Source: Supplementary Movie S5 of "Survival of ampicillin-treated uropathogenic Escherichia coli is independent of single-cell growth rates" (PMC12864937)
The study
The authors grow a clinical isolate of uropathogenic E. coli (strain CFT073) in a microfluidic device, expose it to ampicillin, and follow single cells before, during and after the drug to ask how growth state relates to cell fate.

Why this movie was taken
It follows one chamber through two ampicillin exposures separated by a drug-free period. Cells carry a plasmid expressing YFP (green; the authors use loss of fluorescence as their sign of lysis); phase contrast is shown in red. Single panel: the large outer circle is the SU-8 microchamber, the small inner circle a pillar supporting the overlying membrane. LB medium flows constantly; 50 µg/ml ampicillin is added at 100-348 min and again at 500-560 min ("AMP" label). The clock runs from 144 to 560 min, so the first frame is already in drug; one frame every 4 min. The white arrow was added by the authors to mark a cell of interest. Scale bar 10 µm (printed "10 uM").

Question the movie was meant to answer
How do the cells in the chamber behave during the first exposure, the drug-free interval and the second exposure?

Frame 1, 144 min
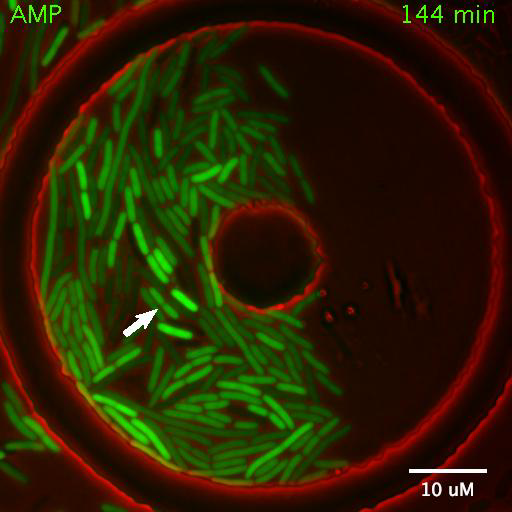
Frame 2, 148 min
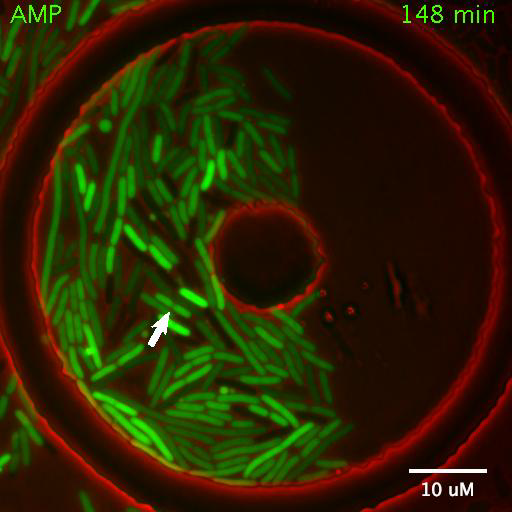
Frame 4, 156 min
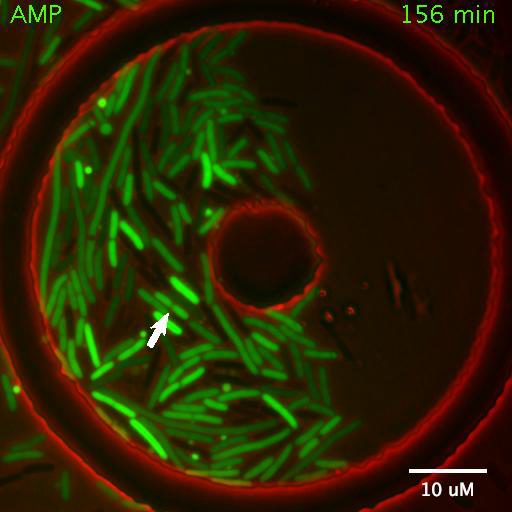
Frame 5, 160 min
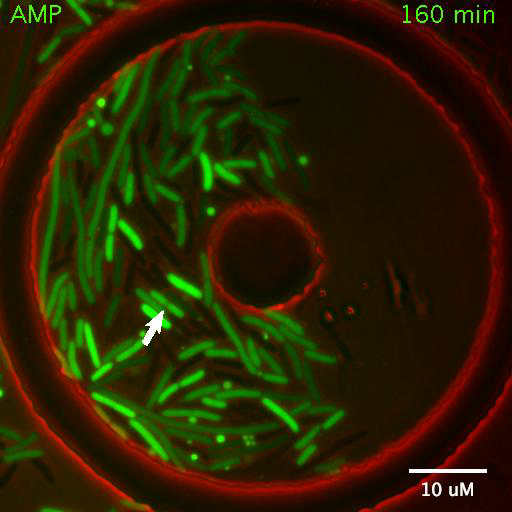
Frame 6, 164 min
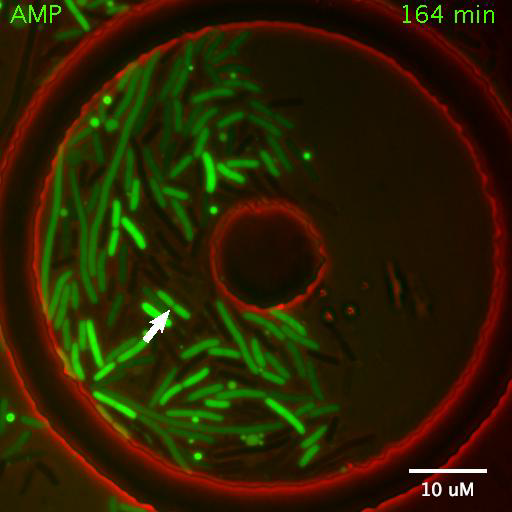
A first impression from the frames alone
Both units of one pair arrest for 200 min under ampicillin and restart together. Seen: both units keep YFP and a combined length near 5.2-5.4 µm from 144 to 348 min while almost all their neighbours lyse. The pair has lengthened by about 364 min (16 min after drug removal), and the two units then elongate similarly. Inference: if they are sisters, they may share an inherited or coordinated protective state. The short lag suggests arrest without deep dormancy. Established: growing E. coli has been reported to arrest on exposure and later recover (PMC12074638). The movie starts in drug, so it cannot show whether arrest came first. A shared location or chance remains possible with one pair.

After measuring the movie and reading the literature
Two joined bacterial halves pause and restart together
In the one pair seen, two joined bacterial units, probably the two halves of one almost-divided cell, stayed intact at nearly constant length through at least 200 minutes of ampicillin and both resumed growing within about 16 minutes of its removal, while another survivor in the same chamber waited 64-80 minutes.

The tests that an inherited or coordinated protective state needs could not be run. There is one pair, no frame before 144 min, and no set of sister pairs. The one other assessable case speaks against a rule: in Movie S1 the survivor's likely sister lysed.

The observation itself holds, for 1 pair in 1 chamber. The two units kept lengths of 2.69 and 2.55 µm from 144 to 348 min, with a combined creep of 3%, so they nearly, not absolutely, stopped. A bright neighbour in the same drug lengthened by about 26% in 16 min, so growth was detectable. After washout the lower unit clearly lengthened by 356 min and the upper by 364 min. They parted at their original junction around 428-440 min and both divided.

The chamber offers a comparison the first reader missed. One separate small survivor was equally arrested (3.1-3.2 µm) but restarted 64-80 min after washout; another fluorescent cell showed no sustained elongation. A common washout time therefore did not set one restart time for all, although with one comparison cell about 14 µm away, local conditions are not excluded.

The simplest reading, inferred rather than seen, is common origin. The constriction is present in the first frame, keeps its depth for 200 min, and is where the units part. That suits one late-dividing cell or two sisters still joined; the authors call it 'a growing cell'. If it is one cell, agreement between halves is trivial. If two, one pair cannot establish inheritance. Fig. 2a also shows companion traces ending in death. Whether growth stopped before or after drug entry cannot be seen.

The arrest is ordinary for this paper: Fig. 2a plots near-flat size in drug for cells that had been growing. The prompt restart is less ordinary. The paper gives a median lag of 218 min, and by eye the arrowed cells in S1-S3 stay static for at least about 80 min, 0 of 3 matching this pair. The lag definition was not found; counted to division, this pair's value is about 80-90 min. Arrest without deep dormancy is a fair inference, not a demonstration. Fig. S2 may plot this lineage but could not be displayed.

The nearest paper opened, Umetani et al., describes one E. coli sibling pair that both survived ampicillin and argues that independence would make it virtually impossible. Fang and Allison describe persisters dividing into healthy and defective daughters. What is left as new is one near-simultaneous restart. Comparing sisters with non-sisters across chambers, with pre-drug lineages, would decide it.

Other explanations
1. Shared protective state inherited by two separate sisters (about 15%). For: Umetani et al. argue from one sibling pair. Against: 1 pair cannot show it; in the only other assessable case (S1) the likely sister lysed; Fig. 2a shows companion traces ending in death.
2. Shared location or local washout (about 10%). Against: neighbours beside the pair lysed by 188 min, and another survivor restarted later. Not excluded: that survivor is about 14 µm away and n = 1.
3. Unrelated cells joined by chance (about 5%). Against: fixed end-to-end junction, separation there.
4. Measurement artefact (under 3%). Against: lengths constant while brightness changes; a neighbour's growth is detected.
5. Arrest preceded drug (about 20%; overlaps with the others). Against: legend says growing cell. Cannot be tested in this movie.

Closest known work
Nearest: PMC12074638 (Umetani et al., eLife 2025; opened in passages): wild-type E. coli in membrane-covered microchambers. Same: growing cells that arrest under ampicillin and recover and, in M9, a single pair of siblings born before exposure that both survived and regrew, judged virtually impossible under independence. Differs: strain, M9, known lineage; I did not see whether restarts were simultaneous. Left as new here: only the 8-12 min agreement of restart in one joined pair, against a 64-80 min restart in one other survivor.
PMC10090945 (Fang and Allison 2023; opened in passages): persisters after ampicillin partition damage unevenly into healthy and defective daughters, including a UTI isolate. Here both units grow.
PMC12864937 (source; opened): survivors plateau and regrow.
PMC3527273 (not opened, abstract opening only): lineage predisposition in stress survival under streptomycin.

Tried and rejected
Whole-object mask length gave 5.9-6.1 µm, a larger value from a moment-based axis and looser threshold; its area rose about 24% over 192-348 min as the threshold fell with fading signal, which would count against arrest, but half-maximum widths stayed near 1.0 µm. Replaced by per-unit profiles. The first neighbour tracker had wrong seeds; only its early bright-cell lengths are used. The long cell by the pillar could not be tracked. Correlation of unit lengths (-0.54) not used: a shared dividing point makes it negative. Sister fates in S2, S6, S16 not assignable from sampled views. Not run: sister/non-sister statistics, pre-drug growth of the pair (frames absent), measured restart times in S1-S3 (by eye only).

